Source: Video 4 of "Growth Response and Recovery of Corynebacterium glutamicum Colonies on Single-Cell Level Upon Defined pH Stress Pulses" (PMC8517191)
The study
The authors grow the bacterium Corynebacterium glutamicum (wild type ATCC 13032) in microfluidic monolayer chambers (80 x 90 µm, 750 nm high) with continuous medium flow at 30°C. They switch the medium pH rapidly for a defined time and study growth of colonies and single cells.

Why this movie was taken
It is the example of a single 6 h pulse of pH 10. By the general protocol, cells first get about 4 h in CGXII medium at pH 7, then the pulse, then pH 7 medium again. Phase contrast, 100x oil objective, one chamber, one panel; no fluorescent marker, cells appear dark. Images were taken every 10 min; the printed clock (apparently h:min) runs from 00:00 to 23:00. Some movie frames are repeats. Scale bar 10 µm. The white logo is an overlay.

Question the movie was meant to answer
How do individual cells and the colony behave over time when the medium pH is temporarily changed, and do cells in one colony behave alike or differently?

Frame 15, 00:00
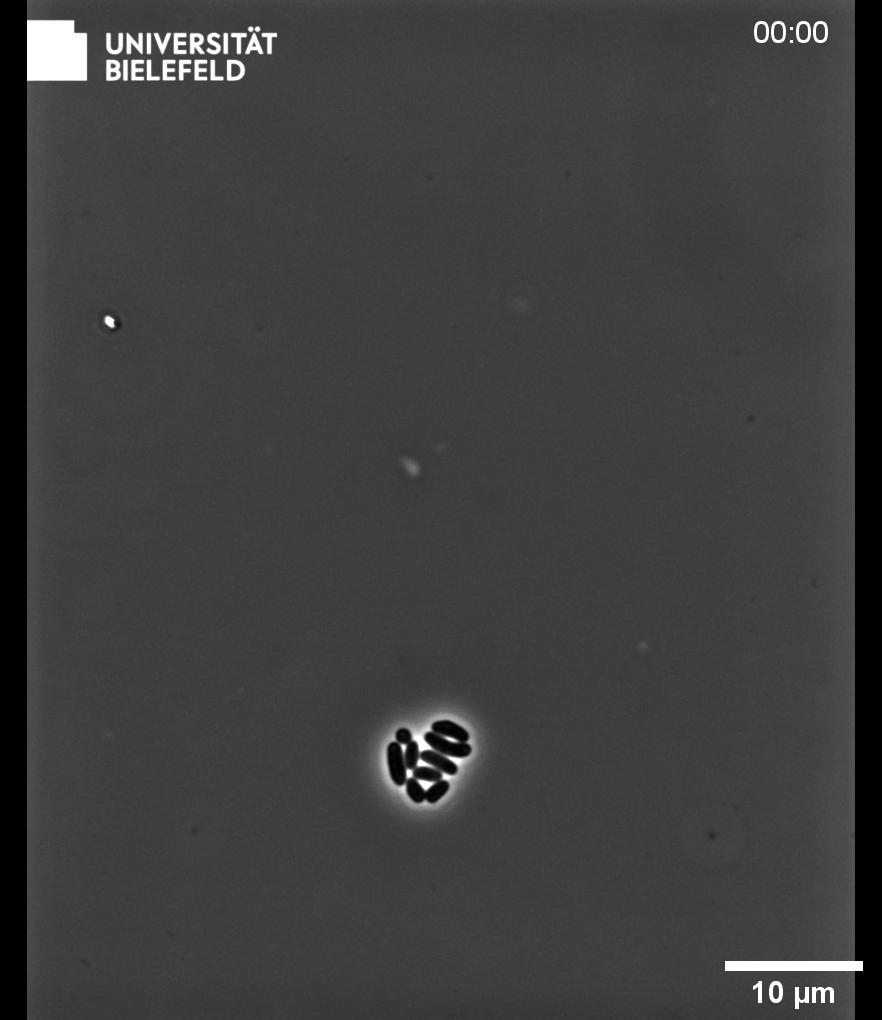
A microcolony of about nine *Corynebacterium glutamicum* cells, probably descended from one or a few founders, is growing in a single layer, with constant flow renewing nutrients and setting the outside pH. In this species, rods are known to extend from their poles, where DivIVA recruits wall synthesis (PMC4285798), and to build a peptidoglycan–arabinogalactan wall capped by a mycolic acid layer. After septation the daughters snap apart at an angle; the two short cells meeting in a V at the colony's lower edge fit a recent division of this kind.

The cells look intact: they are uniformly phase-dark, meaning dense, protein-rich cytoplasm, with no pale ghosts. Lengths of roughly 2 to 3.5 µm suggest different cell-cycle stages, as expected in an unsynchronised population. One small round cell may be very short or tilted. A single frame cannot show growth rate, but by the protocol this should be the pH 7 phase.

The coming pulse, pH 10 by the file's label, tests pH homeostasis. Other work shows that *C. glutamicum* holds its cytoplasm near pH 7.5 only between about pH 6 and 9, while the electrical membrane potential compensates for a reversed pH gradient, so the proton motive force stays fairly constant up to pH 11 (PMC2807442). The likelier threat is therefore the cytoplasmic pH itself. The question is whether sister cells stall, die or recover alike.

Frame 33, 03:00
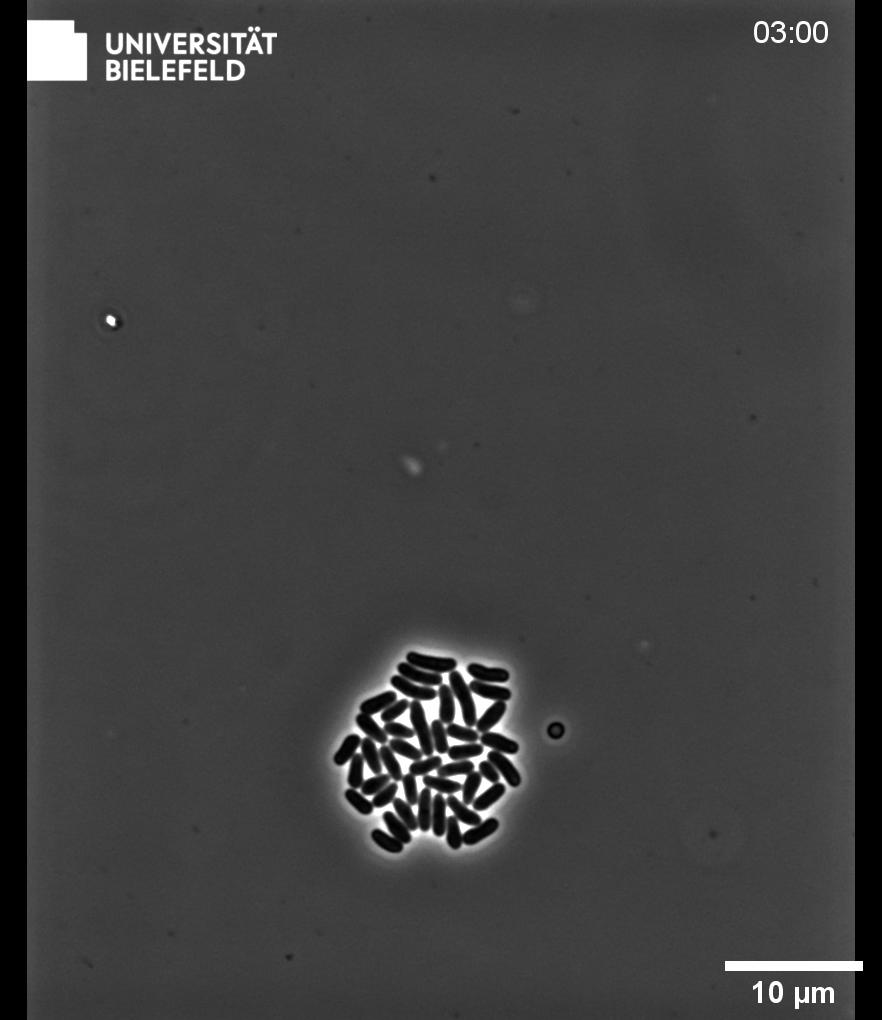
The colony is in unrestricted exponential growth, as expected for the pH 7 phase. It expands from about nine cells to just over 40 in 3 h, a doubling time near 75–80 min (about 0.5 per hour), close to rates known for this strain in CGXII. The rise is steady, with no lag or stall, so energy and nutrient supply are probably ample.

Growth and division stay balanced: the cells multiply while remaining short, uniformly dark rods, with no filaments or ghosts. Daughters repeatedly meet at angles and leave triangular gaps, consistent with snapping division, so the monolayer becomes a patchwork of orientations as growing cells push neighbours outward.

The small round cell at the colony edge is gone by 00:20, when a similar round body appears well beside the colony. It is probably that cell washed or pushed off, though a newly arrived cell or debris is possible; it neither grows nor divides. Otherwise the colony looks uniformly healthy, giving a clean baseline for the pulse.

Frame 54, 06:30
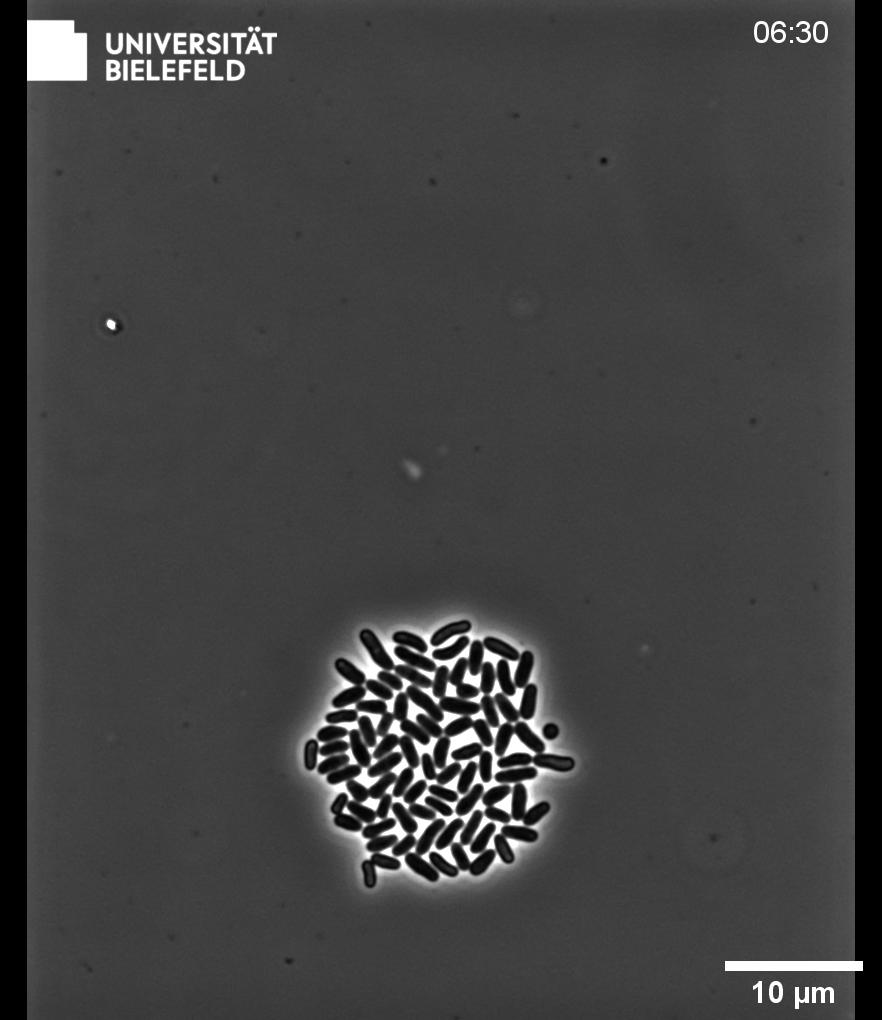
The colony stops growing abruptly, almost certainly because the stress medium has arrived. It keeps its earlier pace until 04:00, roughly doubling to about 85 cells; from 04:10 the cells neither elongate, divide nor push one another, and each holds its place through 06:30. Arrest of the whole colony within one sampling interval, with space still free, argues against crowding or gradual starvation. The file is labelled pH 10, but the same recording is also posted as the study's 6 h pH 5 example, so the direction of the shift is uncertain. Either pH lies outside the range in which this species holds its internal pH (PMC2807442). Disturbed cytoplasmic pH, halting polar wall synthesis and septation, is therefore a probable cause; collapse of proton motive force is less likely, since it is reported to persist from pH 4.5 to 11.

The cells do not respond alike. From about 04:20, rim cells slowly turn pale inside while keeping a dark outline: about a third are clearly pale by 06:30, against almost none inside. Cells also shrink by about 3% in area. This suggests loss of water or cytoplasmic material inside a still-intact wall, though slight defocus may contribute. Rim cells may lack buffering by neighbours, but that is a guess. Dark cells are arrested, not necessarily alive; only the return to pH 7 will tell.

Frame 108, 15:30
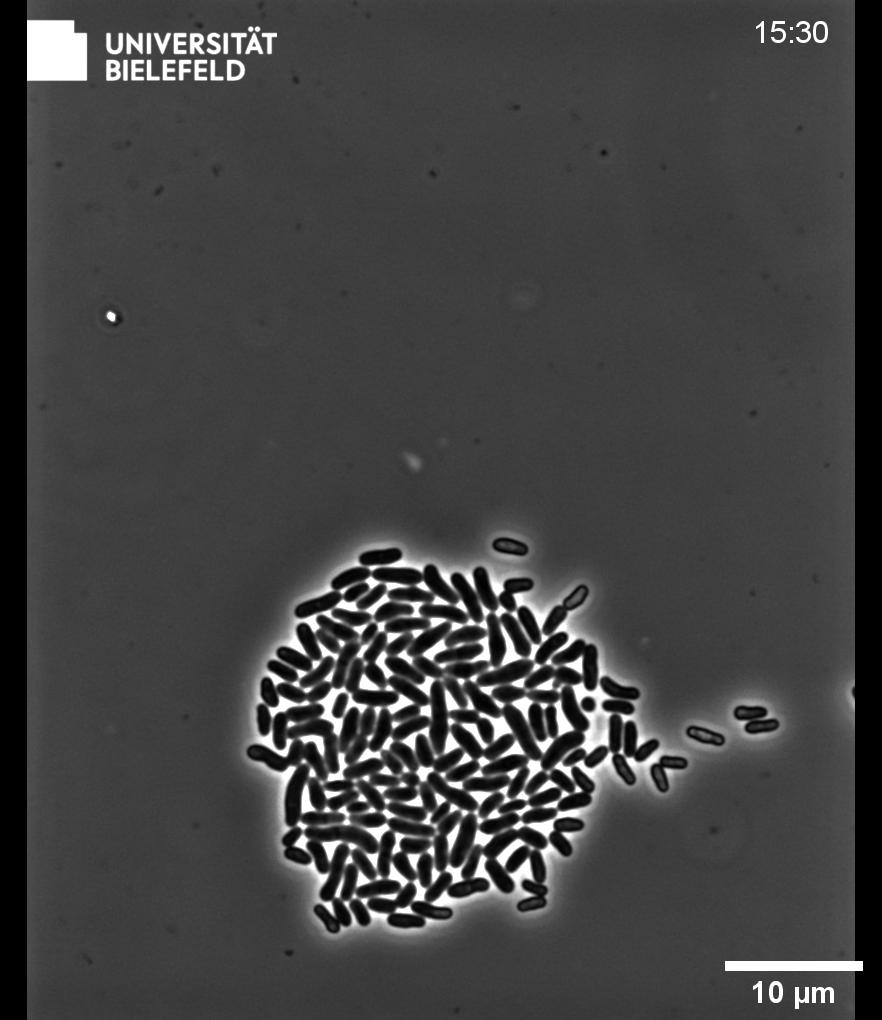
Only a few cells restart the colony, and they do so soon after the pulse ends. Nothing grows until 10:00. Between 10:00 and 10:10 the cells darken and fill out by about 2–3% in area without moving, probably as pH 7 medium returns and shrinkage partly reverses. Most pale rim cells fill out too yet show no growth, so this is not in itself recovery.

By 10:30–10:50 four inner cells are already lengthening, while most others barely change: of 84 cells followed to 11:50, fewer than ten gain more than a fifth in area. One grower reaches about 7 µm before bending into two around 12:20, so wall synthesis apparently restarts before septation. With so few founders, the colony gains almost nothing by 12:00 and about a third by 14:00, then reaches about twice its arrested area by 15:30. Many dark cells are still long and thick, some over 4 µm.

The fates are split. Pale cells show no obvious growth and leave the rim from 11:20 as neighbours push; some then drift several micrometres, probably with the flow, and leave the view. They are probably dead or badly damaged, though dormancy remains possible. The first growers lie inside, but so do many non-growers, so position alone does not decide survival. The round body still has not grown.

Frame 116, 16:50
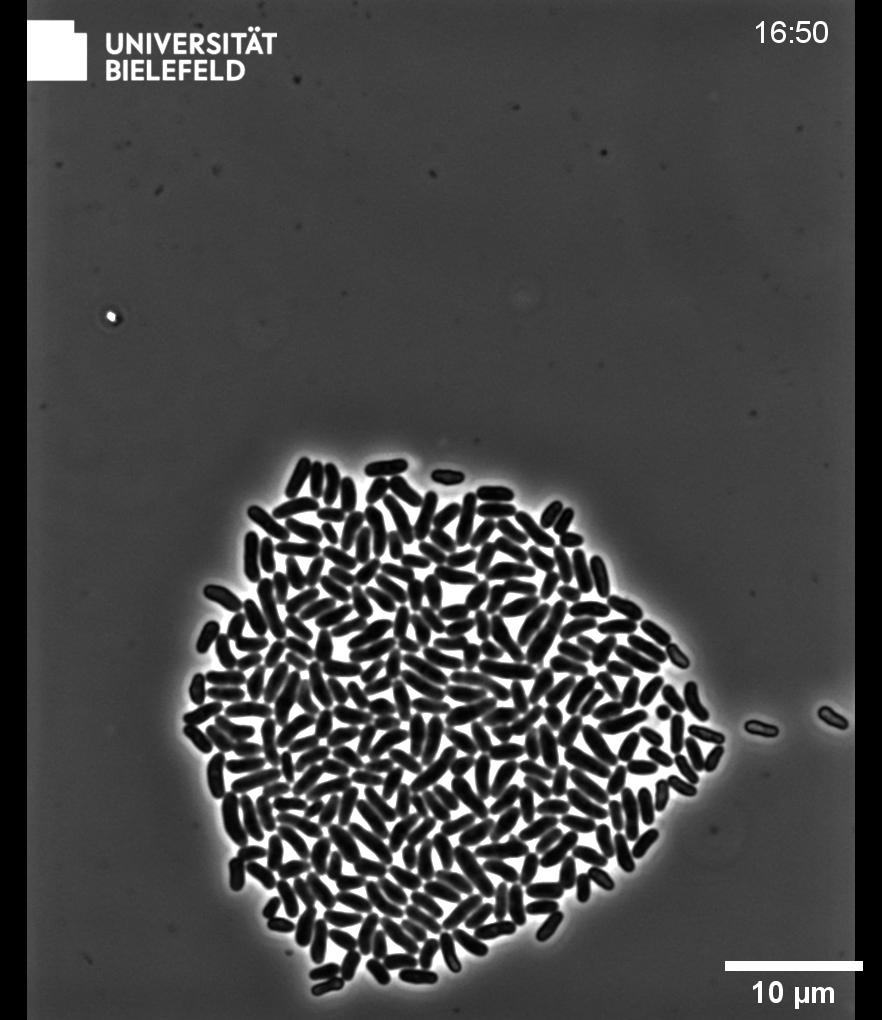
The colony has regained roughly its pre-pulse growth rate. Its area nearly doubles in 80 min, close to the earlier 75–80 min doubling time. The surviving lineages have therefore probably restored pH homeostasis and energy supply, rather than limping on with lasting damage.

Division is catching up with elongation: the longest rods of over 4 µm become rare, and most cells are again uniformly dark and about 2–3.5 µm long. The oversized survivors are probably being cut back to normal length by septation, and snapping division keeps opening angular gaps between daughters.

Pale, non-growing cells persist around the rim, most densely at the flow-side tip, and make up a shrinking share as growers multiply. The round body is pushed about 5 µm outward without enlarging, a passive marker of this pressure. Most stranded cells now hold position from 15:40 until the advancing colony reaches the nearest. The low ceiling probably pins them, so at this stage growth pressure moves non-growers more than flow does.

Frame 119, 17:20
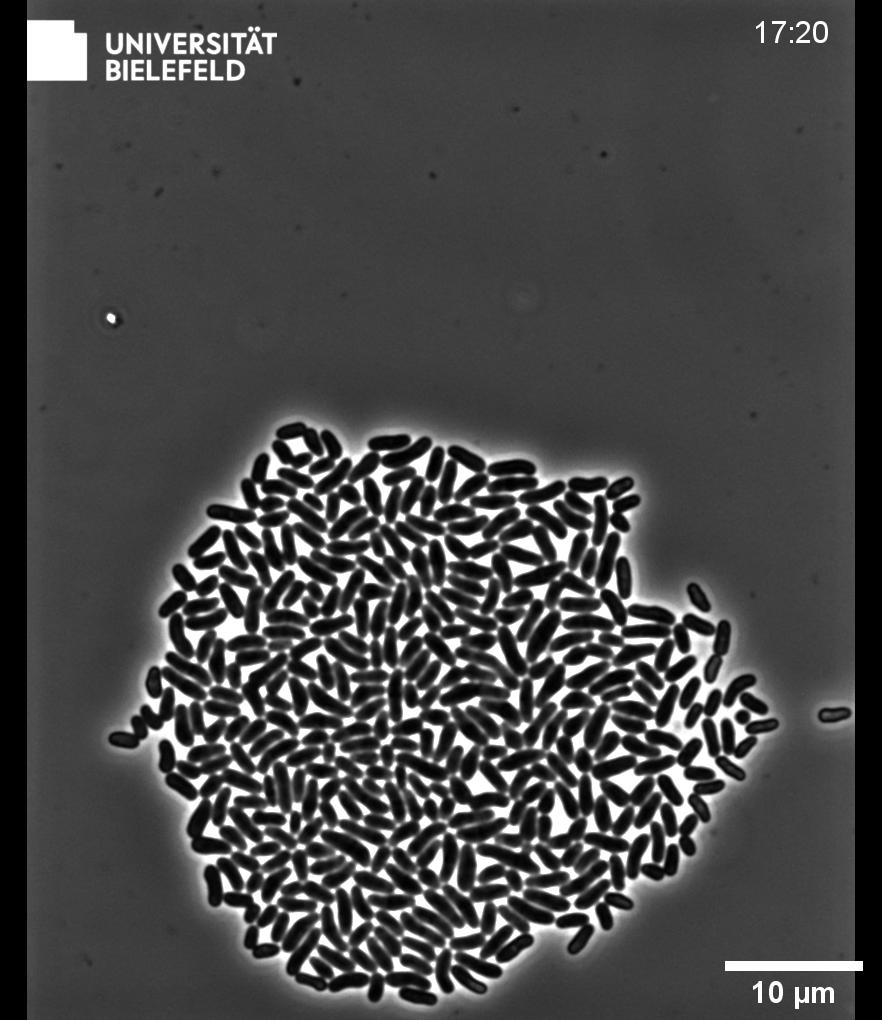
The surviving lineages keep growing exponentially, so recovery is holding and not just a brief burst after stress. Colony area rises by about a quarter to a third in 30 min, a doubling time of roughly 75–90 min. Many interior cells are now short, around 2–2.5 µm, as expected if septation is still trimming the oversized survivors.

Growth now reshapes the colony by sudden slips. Cells beside the pale tip shift about 3 µm within 10 min, opening a notch in the rim, and a short file of cells pops outward on the opposite side between 17:10 and 17:20. Local growth alone is too slow for this; probably pressure builds among interlocked rods, then releases as they slide or rotate.

The pale cells show no growth and are pushed along, loosely packed, at the tip. The nearest stranded one joins them by 17:00, while the farther only rotates. The round body moves nearly 6 µm, still unchanged in size.

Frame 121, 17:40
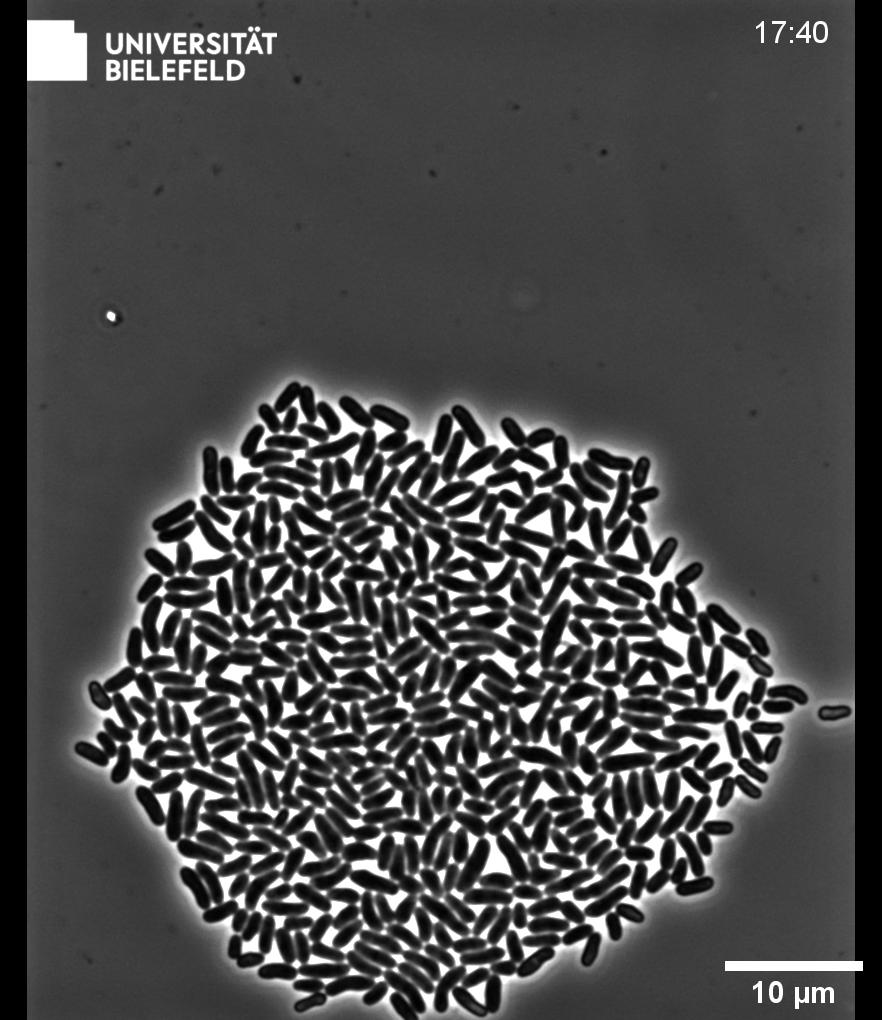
The surviving lineages keep growing at their recovered rate: colony area rises by about a fifth in 20 min, a doubling time of roughly 75–80 min. The lower rim now reaches the edge of the view, so later area estimates will fall short.

Growth also repairs the colony's shape. The notch beside the tip is partly filled by 17:30 and nearly gone by 17:40, as cells rotate and slide into it. That is probably expansion pressure driving rods toward the open space.

Size recovery is uneven. Most cells are short, but one thick, spindle-shaped interior rod apparently lengthens from about 4 to 5 µm without dividing, probably because its septation remains delayed.

Pale, apparently non-growing cells still sit at several places around the rim. One on the side opposite the tip is carried outward about 4 µm. The round body moves under 1 µm while a neighbouring pair slides about 3 µm past it, and the last stranded cell remains in place.

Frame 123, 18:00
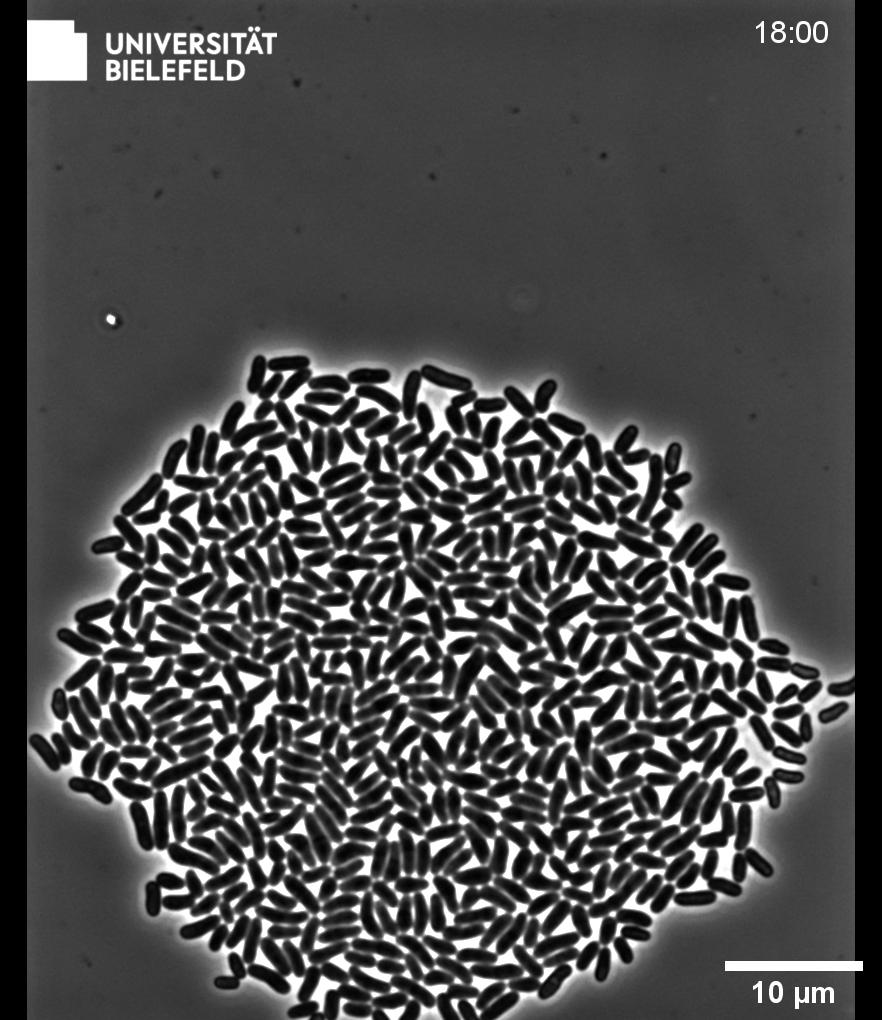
The surviving lineages keep expanding the colony, and the delayed spindle-shaped survivor now appears to divide. It is still one thick rod of about 5 µm at 17:50. By 18:00 a thick cell of about 4 µm and a shorter one meet at an angle in its place. This fits an uneven septation followed by snapping, so its division was probably postponed rather than lost, although crowding makes the tracing tentative.

Visible area rises by about a fifth in 20 min. That is a minimum, because more of the lower rim has left the view, so growth has not visibly slowed.

Non-growers remain passive passengers. Three short, paler cells on the upper-right rim move outward about 2.5 µm as a group without obvious lengthening, and a pale one on the opposite side moves about 3 µm. At the loose tip a gap reopens by 17:50 and persists, probably because its non-growing cells cannot fill it. The stranded cell rotates but stays in place; the untraceable rod now beside it may have been pushed from the tip.

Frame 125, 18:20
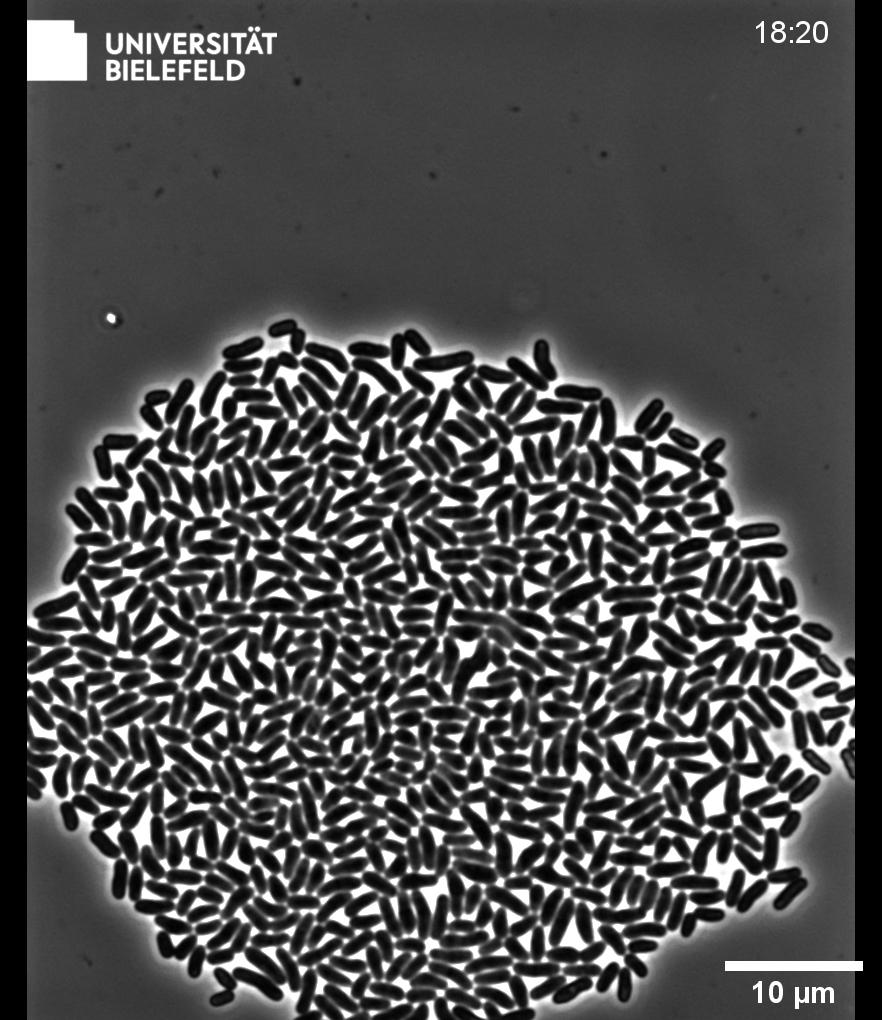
The surviving lineages appear to be growing throughout the colony, not just at the rim. The central thick cell barely moves, a spindle-shaped rod about 8 µm away shifts roughly 1 µm, and the upper rim advances about 2.5 µm. This graded displacement fits interior cells adding material and pushing outward, so nutrients probably still reach the centre. The upper expansion suggests a doubling time near 75 min, but three sides are now cut off.

Size recovery remains uneven. The spindle-shaped rod is the larger product of the 18:00 division, and it lengthens again, to about 4.4 µm. A curved rod between it and the centre extends to about 7 µm without dividing, so septation is apparently failing in it while its wall still grows. The thick central cell, a different one, now has a bulged, irregular outline, probably from disturbed wall growth or septation, though overlap with a neighbour could look similar. Blurred, greyer rods nearby may be tilting under pressure and need not be losing cytoplasm.

At the upper-right rim, a stack of parallel rods rotates and fans out. The three paler cells there ride outward without obvious lengthening, and the gap behind the loose tip persists. The stranded cell can no longer be followed.

